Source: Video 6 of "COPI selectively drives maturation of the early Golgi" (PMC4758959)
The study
The authors use live fluorescence microscopy of budding yeast (Saccharomyces cerevisiae), whose Golgi cisternae are not stacked and appear as separate spots, to study how resident Golgi proteins come and go, and what the COPI vesicle coat does in this.

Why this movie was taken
It is a control with functional COPI and no rapamycin treatment. Cells express Kex2-GFP (green), a transmembrane processing protease, and Sec7-mCherry (red), a peripheral membrane protein used as the late Golgi marker; overlap looks yellow to white. Scattered light (blue) shows the cell outlines. Top panel: the unedited movie. Bottom panel: the same cells after editing to keep only the fluorescence of two chosen cisternae, with other signals erased. Each frame is an average projection of a deconvolved, bleach-corrected confocal Z-stack, one every 2 s for 5 min at room temperature; the clock is min:sec. No scale bar is visible in the frames supplied.

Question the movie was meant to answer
How does the timing of Kex2 and Sec7 labelling compare on individual structures, and why do the two markers overlap only partly?

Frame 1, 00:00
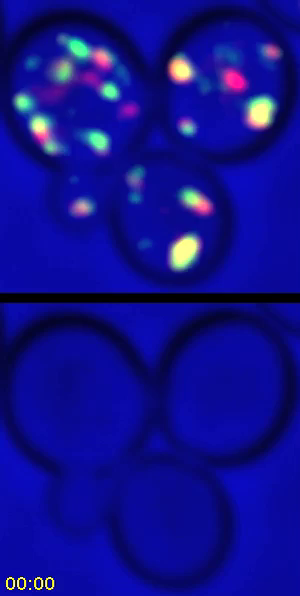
Each budding yeast cell runs its Golgi as separate cisternae scattered through the cytoplasm, so each spot here is one cisterna or a few too close to resolve. Earlier work shows that yeast cisternae mature, exchanging early resident proteins for late ones while secretory cargo stays inside. The two markers must reach a cisterna differently. Kex2, a protease that cleaves precursors such as pro-alpha-factor, spans the membrane and has to be delivered by membrane carriers. Sec7, which activates the GTPase Arf1 for late-Golgi carrier formation, binds the membrane from the cytosol. With COPI functional, the movie asks whether they arrive and leave on the same schedule.

At this moment the population is mixed. In the most spot-rich cell, some structures carry mostly Kex2, others mostly Sec7 and others both; the neighbouring cells hold several bright double-labelled structures, and the small bud already has one. Partial overlap could mean that single cisternae pass through these states in turn, or that the markers occupy distinct compartments, with some Kex2 perhaps in endosomes. Adjacent, offset signals may also be two touching structures. One snapshot cannot decide. The edited panel is empty, so the two cisternae chosen for tracking are probably not yet detectably labelled.

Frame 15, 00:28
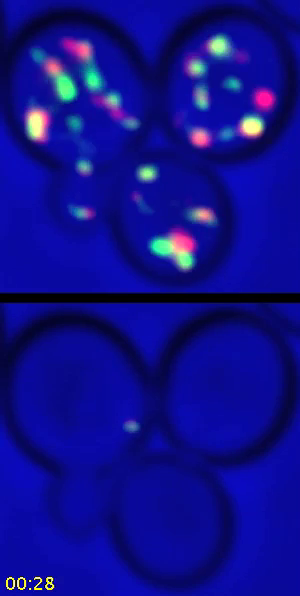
A cisterna begins its Kex2 phase before it recruits Sec7. In the spot-rich cell, the first tracked structure becomes detectable with Kex2 alone at 00:08 and strengthens. A weak Sec7 signal joins it from about 00:20, and by 00:28 both markers are clear on the same membrane, a lag of roughly 12 s. A faint Kex2 spot near the bud neck brightens and then pales similarly, though untracked. Carriers are probably delivering Kex2 to this cisterna, perhaps from older ones, before its membrane can bind cytosolic Sec7; in other work, active Arf1, Arl1 and Rab1 recruit or stabilise Sec7 on the late Golgi [PMC10690275].

Departure follows the same order. In the right cell, a large double-labelled cisterna loses its Kex2 between about 00:04 and 00:12 and carries on with Sec7 while Kex2 membrane brightens beside it. Near the bud side of the spot-rich cell, a Kex2-rich structure appears to gain Sec7, lose Kex2 by about 00:14–00:18, then fade, although crowding makes its identity uncertain. Some overlap is only proximity: the large double-labelled mass in the lower cell resolves into Kex2-rich, Sec7-rich and mixed parts. The second chosen cisterna remains undetected.

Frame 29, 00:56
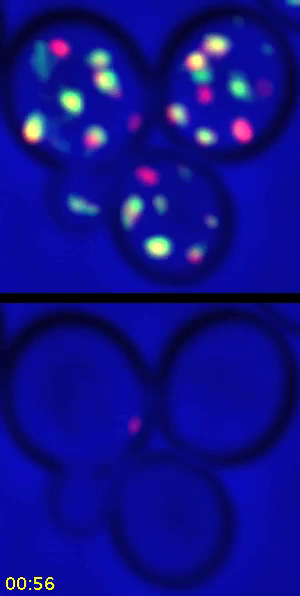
The tracked cisterna is losing Kex2 while keeping Sec7, so it enters a late, Sec7-only phase. Kex2 is strongest near 00:28–00:34 and declines unevenly as Sec7 overtakes it by about 00:38. The last of it goes quickly, between 00:46 and 00:48, just as Sec7 peaks; only a faint trace shows at 00:52–00:54, and by 00:56 Sec7 itself is dimmer. Kex2 thus came first and leaves first, with an overlap of roughly 25 s. Bleaching cannot explain this, because other cisternae keep or gain Kex2.

An isolated, untracked cisterna in the lower cell makes the same switch, from double-labelled to Sec7-rich by 00:42 and nearly Sec7 alone by about 00:48. Another there turns Sec7-rich by 00:32, then fades, as expected if Sec7 finally dissociates into the cytosol.

Because Kex2 is embedded in the membrane, its loss implies export, probably in carriers that recycle it to younger cisternae. A faint bridge near 00:38–00:40 between the switching cisterna and a Kex2-gaining neighbour is suggestive, but may be chance proximity. The second chosen cisterna is still undetected.

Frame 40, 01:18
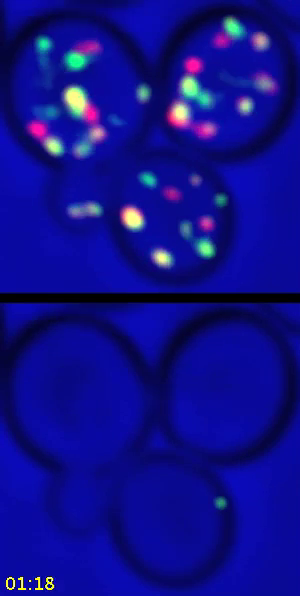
The first tracked cisterna completes its cycle: after losing Kex2, it gives up Sec7, which declines steadily from about 00:50, is faint by 01:06–01:10 and gone by 01:12. Kex2 was detectable for about 40 s and Sec7 for about 50 s. Measured between half-maximal signals, each stayed about 32 s, with Sec7 running some 18 s behind, enough to explain the partial overlap. Sec7 probably dissociates into the cytosol as its membrane-binding cues disappear and the remaining membrane is consumed into carriers; neither step is resolved here. The lower cell's Sec7-only cisterna also fades by about 01:08, so this ending is shared.

The second chosen cisterna now begins with Kex2 alone, faint at the lower cell's periphery from 01:00 and brighter by 01:18, still without obvious Sec7. An untracked Kex2 structure arises near the first tracked cisterna while that one still carries Sec7, so it is a separate structure rather than the old one reverting; it pales by 01:18, suggesting Sec7 arrival. At the spot-rich cell's edge, a double-labelled structure becomes Sec7-dominated within about 10 s, so Kex2 export can be rapid.

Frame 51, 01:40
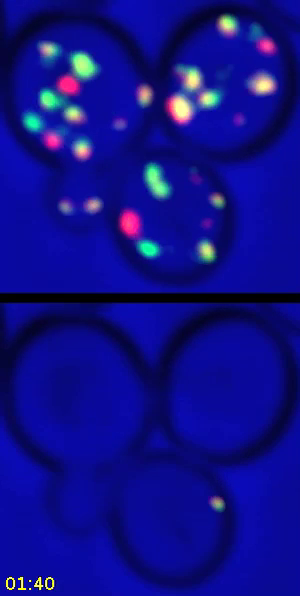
The second tracked cisterna repeats the sequence, receiving Kex2 before recruiting Sec7. Its Kex2 stays weak to about 01:22 and then rises steeply to a plateau at 01:26; Sec7 appears near 01:32–01:34 and both markers are clear by 01:40. By first detection the lag is roughly 30 s, against about 12 s in the first cisterna. Much of the difference is the long, faint Kex2 lead-in, so the order is held and slow early delivery of Kex2 may account for the longer lag better than slow Arf1 activation.

Kex2 departure can be abrupt. The large central structure in the spot-rich cell is double-labelled until about 01:32, then nearly Sec7 alone by 01:40. The lower cell's large mass switches more gradually, while a Kex2 structure brightens beside it from 01:26. That neighbour could be receiving recycled Kex2, but no transfer is resolved.

In the lower cell's middle, a Sec7 spot meets a Kex2 spot by 01:26 and Kex2 then dominates. This is probably an old cisterna fading over a young one, rather than maturation reversing, although fusion is not excluded.

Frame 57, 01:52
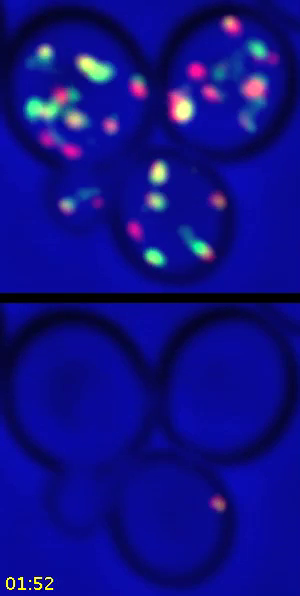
The second tracked cisterna is now exporting Kex2 while retaining Sec7. Kex2 is still strong at 01:42, Sec7 takes over between 01:46 and 01:50, and some Kex2 remains at 01:52. The overlap has lasted about 20 s so far, approaching the 25 s or so seen in the first cisterna despite the longer lead before Sec7 arrived.

The same switch occurs elsewhere: in the spot-rich cell, an isolated structure near the bud goes from double-labelled to almost Sec7 alone by 01:48–01:52. Meanwhile, the lower cell's elongated Kex2 body resolves by 01:44 into two bodies. Two Kex2-bearing cisternae were already distinct there at 01:30–01:32 and had only touched in between, so this is separation rather than fission of one cisterna, and both then gain Sec7.

In the lower cell, the large Sec7-only structure stretches and dims from 01:42, leaving a small spot by 01:48. It is probably breaking into carriers as Sec7 dissociates. At that cell's lower edge, Kex2 reappears against a Sec7 spot by 01:50, but a separate Kex2 structure had approached, so this is proximity rather than reversal.

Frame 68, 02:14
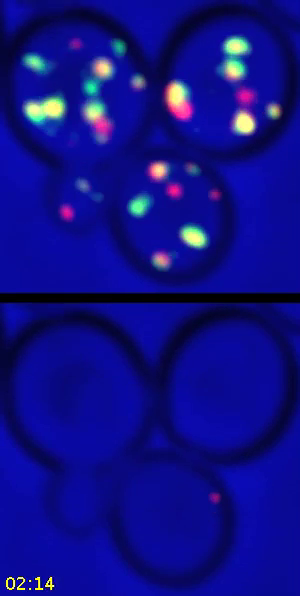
The second tracked cisterna finishes exporting Kex2 and enters its Sec7-only phase. Some Kex2 lingers at 01:56–01:58 but is gone by 02:00. Sec7 stays fairly strong to 02:12, then drops to a small remnant by 02:14. Kex2 was thus detectable for about 60 s, against 40 s in the first cisterna, but again arrived and left first, and the overlap was about 25 s in both.

Untracked cisternae agree. The bud's double-labelled structure becomes Sec7-only by 02:14, and one at the lower cell's base goes from Kex2-rich to Sec7-rich within about 20 s.

A cisterna can also gain Kex2 by coming together with others. In the lower cell, several small Kex2-bearing structures converge around an older mixed spot, look three-armed at 02:04, and by 02:08 form one large, compact Kex2-rich body that then gains Sec7. Fusion would explain this, but tight clustering is not excluded. In that cell's middle, a cisterna loses Kex2 while an adjoining Kex2 structure brightens; they appear connected at 02:04, then separate, so Kex2 may be recycling, though no carriers are resolved.

At the spot-rich cell's edge, an apparent Sec7-to-Kex2 reversal is two structures: by 02:04 a fading Sec7 signal has separated from a Kex2 spot, which later pales.

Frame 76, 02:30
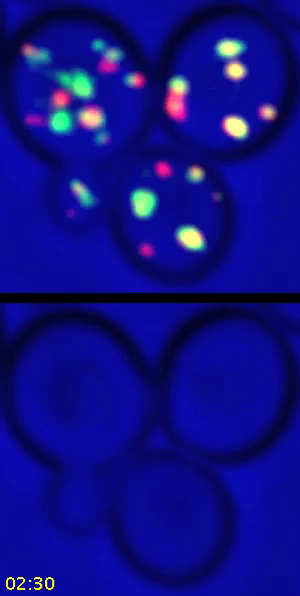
The second tracked cisterna completes its cycle by losing Sec7, which is faint at 02:16 and undetectable by 02:18. Sec7 was detectable for about 45 s and Kex2 for about 60 s. Between half-maximal signals, however, the two tracked cisternae are closely alike: Kex2 lasts about 30 s and Sec7 about 32 s in each, with Sec7 arriving and leaving roughly 20 s later. They share the core schedule as well as the order, and differ mainly in how long Kex2 stays faint beforehand. A small Kex2 spot seen near that site by 02:26–02:28 probably came from the younger Kex2 structure beside it, which stretched toward the site at 02:20–02:24, and is not the old cisterna reverting.

The lower cell's other cisternae follow the same course: the double-labelled one nearest the spot-rich cell is almost Sec7 alone by 02:22, while the basal one loses its remaining Kex2 by 02:20. In the bud, the Sec7-only cisterna fades as Kex2 structures near the neck brighten and begin to gain Sec7.

In the spot-rich cell, a central structure builds up Kex2 with little Sec7, probably by receiving recycled protease. The crowded double-labelled pair resolves into separate Kex2-rich and Sec7-rich bodies by 02:24–02:28, so some of its overlap may have been proximity.

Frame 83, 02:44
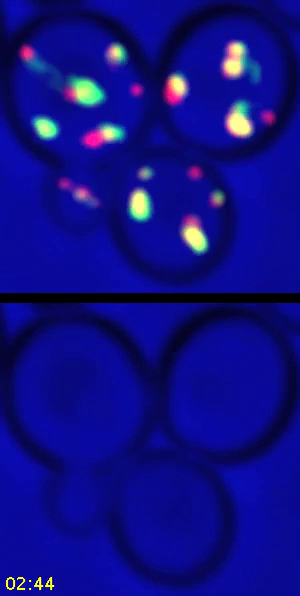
Both tracked cisternae have finished, and neither marker reappears in the edited panel, but untracked cisternae continue the same cycle. Sec7 arrival is gradual: the lower cell's large Kex2-rich structure becomes clearly double-labelled by 02:40–02:44, and an upper cisterna in the spot-rich cell does so by 02:42. Kex2 loss can be faster. Isolated cisternae in the lower and right cells change from double-labelled to nearly Sec7 alone between about 02:34 and 02:42, and the bud's pair also becomes Sec7-dominated.

In the lower cell, the old Sec7-only cisterna facing the spot-rich cell fades by 02:36, while a faint Kex2 spot beside it persists and pales by 02:44. This is one structure ending next to a younger one, not reversal.

In the spot-rich cell, a cisterna near the bud sheds most of its Kex2 by 02:36–02:42 while touching a small Kex2-bearing neighbour. That fits recycling into younger membrane, probably by vesicles too small to resolve, though contact alone does not prove transfer.

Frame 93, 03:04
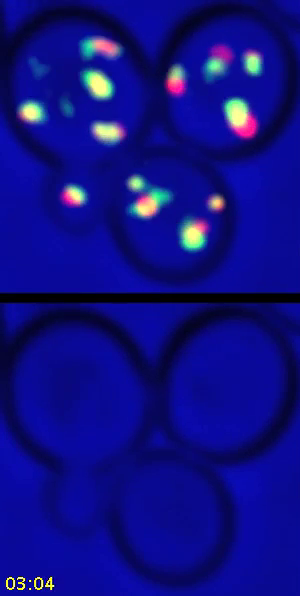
Several cisternae reach the end of the cycle together while younger ones take their place. Sec7-only structures fade in the spot-rich cell by 02:54–02:58 and in the lower cell by about 03:00, with no return of Kex2. In the spot-rich cell, Kex2-rich cisternae meanwhile recruit Sec7: the one at the cell edge turns clearly paler from 02:58, the large central one more gradually. Near the bud, the Kex2-bearing partner gains Sec7 as the old Sec7-rich body beside it fades.

In the right cell, the upper cisternae go from double-labelled to nearly Sec7 alone within about 10 s, while small Kex2 structures brighten alongside. The lower cell's large cisterna becomes Sec7-richer by 03:04 as faint Kex2 membrane appears around it. Both fit recycling of Kex2 to younger cisternae, which other work assigns to the clathrin adaptors AP-1 and Ent5 rather than to COPI [PMC12458367]. No transfer is resolved here and chance proximity remains possible.

The bud appears to shift back from Sec7 toward Kex2, probably because the fading Sec7-dominated pair is replaced by a younger Kex2-bearing cisterna already beside it at 02:44.

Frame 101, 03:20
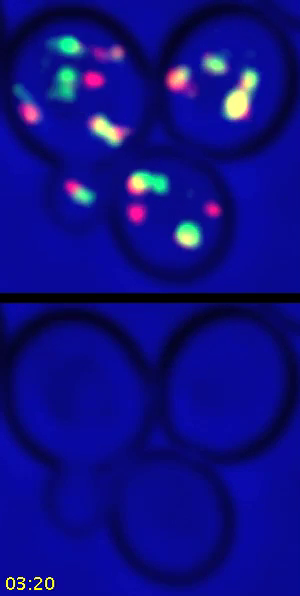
Several cisternae export Kex2 within seconds while keeping Sec7, so the end of the Kex2 phase can be abrupt. In the lower cell, a small peripheral cisterna is double-labelled at 03:06 but nearly Sec7 alone by 03:10–03:12; the mixed one on its other side also becomes Sec7-only by about 03:10. The spot-rich cell's large central cisterna takes longer, becoming Sec7-dominated by 03:12–03:14 and clearing Kex2 by 03:20.

Beside that central cisterna, faint, extended Kex2 membrane appears from 03:10 and brightens into Kex2-rich bodies by 03:18–03:20. These younger structures may be receiving recycled Kex2, but transfer is unresolved and some may simply have moved into view.

Older membrane also moves between neighbours. Sec7-labelled material on the lower cell's large cisterna stretches away from it from 03:04, bridges to the peripheral cisterna and has joined that signal by 03:12–03:14. The large cisterna is left more Kex2-rich and then gains Sec7 again by 03:20, so departure of an older, touching structure probably explains its apparent reversal. Whether that structure fused with the peripheral cisterna or only came to overlap it is unclear, which makes that Kex2 loss a less clean case. In the right cell, the upper Sec7-only structure finishes by losing Sec7 by about 03:12.

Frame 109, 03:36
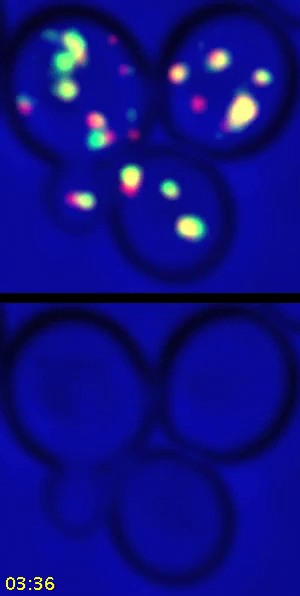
Isolated Kex2 membrane matures while older cisternae finish. In the lower cell, a Kex2-rich body separates from its double-labelled neighbour by 03:22, stays nearly Kex2-only until about 03:30, then pales by 03:34–03:36 as Sec7 begins to arrive. Because it is now alone, proximity cannot explain that overlap. The spot-rich cell's young central Kex2 bodies also gain Sec7 by 03:34–03:36, supporting the view that they are early-phase cisternae rather than a separate Kex2 compartment.

The central cisterna there that cleared Kex2 by 03:20 loses most of its Sec7 by about 03:30, and the lower cell's peripheral Sec7-only cisterna disappears by 03:28.

Near the bud, the elongated double-labelled structure resolves by 03:26 into mixed, Sec7-only and faint Kex2-only parts. The Kex2 part brightens as the mixed part becomes Sec7-richer by 03:36. Kex2 could be recycling between them, but their contact leaves transfer unproven, and whether they were ever one cisterna is uncertain.

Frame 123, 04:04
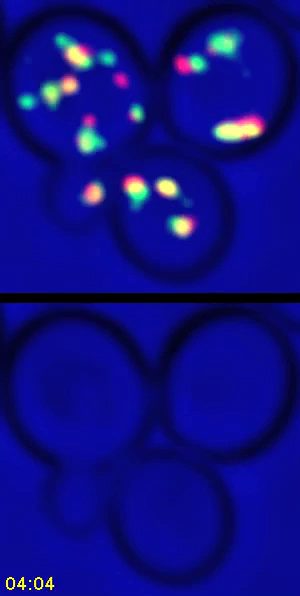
Isolated Kex2 membrane in the lower cell recruits Sec7 gradually: almost Kex2-only until about 03:30, it is strongly double-labelled by about 03:52 and still so at 04:00, a rise of some 20 s. Kex2 export is again faster. The right cell's edge cisterna goes from double-labelled at 03:50 to Sec7 alone by 04:00, and the Sec7-rich cisterna near the spot-rich cell's bud loses its remaining Kex2 by 03:46, then dims.

Younger membrane accumulates Kex2 beside these aging cisternae. The Kex2-rich partner near the bud gains Sec7 from about 03:46. In the right cell, Kex2 structures brighten from 03:50–03:54 next to the upper and edge cisternae, and in the lower cell an extended Kex2 body grows beside a cisterna turning Sec7-rich. Repeated pairing fits recycling of Kex2 to younger cisternae, probably in AP-1 carriers, but transfer remains unresolved.

The lower cell's basal cisterna turns Sec7-rich by 03:50, then seems to regain Kex2. Separate Kex2 and Sec7 bodies at 03:54–04:00 suggest overlap between two cisternae, rather than reversal.

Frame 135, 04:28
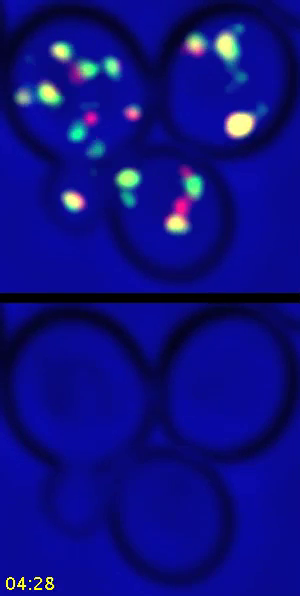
Aging cisternae lose Kex2 as Kex2-labelled membrane grows beside them. In the lower cell, the middle double-labelled cisterna is Sec7-richer by 04:08–04:12 and Sec7 alone by 04:20, while the adjoining faint Kex2 membrane brightens and then separates. The bud's double-labelled cisterna similarly leaves a Sec7-only body beside a Kex2 body by 04:20; its renewed mixed appearance by 04:28 is probably overlap, perhaps with Sec7 also joining the younger one. Near the bud neck, Kex2 bodies flank a mixed cisterna, and by 04:24 a small Sec7-only spot lies between them. These cases fit local recycling of Kex2, but sorting of overlapping structures remains possible, since no carriers are resolved.

An isolated cisterna at the spot-rich cell's edge changes from Kex2-rich to Sec7-rich over about 24 s, with no obvious Kex2-bearing partner. In the right cell, upper Kex2 membrane gains Sec7 by 04:12–04:24, and the edge cisterna's partner does too as the old Sec7-only body fades.

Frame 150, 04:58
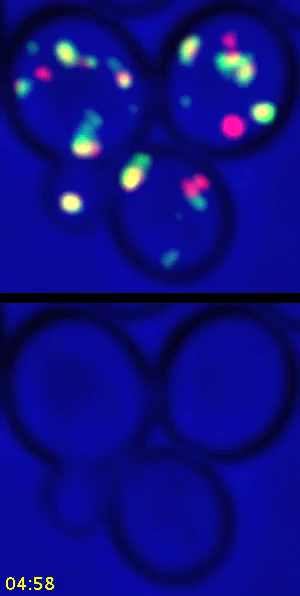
Large cisternae export Kex2 while adjoining membrane gains it, most clearly at the right cell's edge: the double-labelled cisterna turns Sec7-richer from 04:38 and is Sec7 alone by 04:58. Its faint Kex2 partner brightens by 04:44–04:48, then recruits Sec7. The upper cisterna there does the same by 04:48. This fits Kex2 recycling from older to younger cisternae, though no carriers are resolved and this control alone cannot show that COPI is required.

In the lower cell, the middle Kex2-rich cisterna goes through double-labelled to Sec7-only between 04:28 and 04:58, while the basal one loses Kex2 by 04:44 and Sec7 by 04:58. The spot-rich cell's edge cisterna also loses its last Kex2, then Sec7. Near the bud side of the lower cell, a Sec7-rich body appears between Kex2 bodies at 04:52 before the labels overlap again, so crowding probably explains that reversal.

The partial overlap therefore mainly reflects staggered timing: Kex2 arrives and leaves before Sec7, with touching cisternae adding some apparent overlap.

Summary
Yeast Golgi cisternae mature as individual units, gaining and losing resident proteins in order. Kex2 spans the membrane, so carriers must deliver and remove it; Sec7 can bind from the cytosol and dissociate again. The first tracked cisterna carried Kex2 from 00:08, began recruiting Sec7 near 00:20, lost Kex2 at 00:46–00:48 and lost Sec7 by 01:12. The second gained faint Kex2 from 01:00 and Sec7 from about 01:32, lost Kex2 by 02:00 and lost Sec7 by 02:18.

Untracked cisternae in all cells, including the bud, showed parts of the same sequence. New Kex2 structures kept appearing as old Sec7-only ones faded, so the population stayed mixed from 00:00 to 04:58 while its members turned over. Some structures also met, separated or coalesced (lower cell, 02:00–02:08). Kex2 was probably recycled to younger cisternae, but no carriers were resolved. Other work assigns this recycling to the clathrin adaptors AP-1 and Ent5, and finds Kex2 traffic little disturbed when COPI is inactivated [PMC12458367].

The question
Kex2 arrives before Sec7 and leaves before it, so one cisterna passes from Kex2-only to double-labelled to Sec7-only. The edited panel shows this clearly in two cisternae (about 00:08–01:10 and 01:00–02:16). Between half-maximal signals, Kex2 lasted about 30 s and Sec7 about 32 s in both, with Sec7 following by about 20 s; both labels were detectable together for about 25 s. Partial overlap therefore mainly reflects staggered timing, with touching structures adding some false overlap (02:24–02:28).

The two cisternae were chosen for being trackable, but a companion set of frame pairs from this same movie marks 25 structures first seen with Kex2 alone, and all carry Sec7 12–40 s later. Kex2-only structures are therefore mostly young cisternae rather than a separate compartment, although those too brief or crowded to follow were not tested and some Kex2 in endosomes is not excluded. The movie cannot show what COPI contributes.

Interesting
1. Kex2 often brightens beside a cisterna losing it (right cell, 00:04–00:12 and 04:38–04:58). This could be local recycling through short-range carriers or contacts. Confidence is low, because crowding creates chance pairs and some isolated cisternae lose Kex2 with no visible partner (04:04–04:28). Test by photoconverting Kex2 in one cisterna and following it, with COPI or AP-1 inactivated separately, and by comparing pairing with randomised positions.

2. The last of the Kex2 can vanish in about 4–8 s from small isolated cisternae (01:46–01:52; two cases at 02:36–02:42), whereas Sec7 gain took about 20 s where it could be followed (03:30–03:52). Export may become switch-like at the end, perhaps once adaptors reach a threshold. Confidence is low to moderate: in the two tracked cisternae the main Kex2 fall and the main Sec7 rise each took about 16–20 s, and separating structures can exaggerate speed. Test by quantifying many isolated cisternae with faster imaging, together with labelled Arf1 or AP-1.

3. The two tracked cisternae ran almost the same half-maximal schedule, although first detection made their lags look more than twofold different (about 12 versus 32 s). The second had a long, faint Kex2 lead-in. A common timer may start once Kex2 delivery accelerates, with a more variable beginning before that. Confidence is low, with two cisternae and noisy traces. Test by aligning many cisternae on Sec7 arrival, and by altering Arf1 or Rab activation.

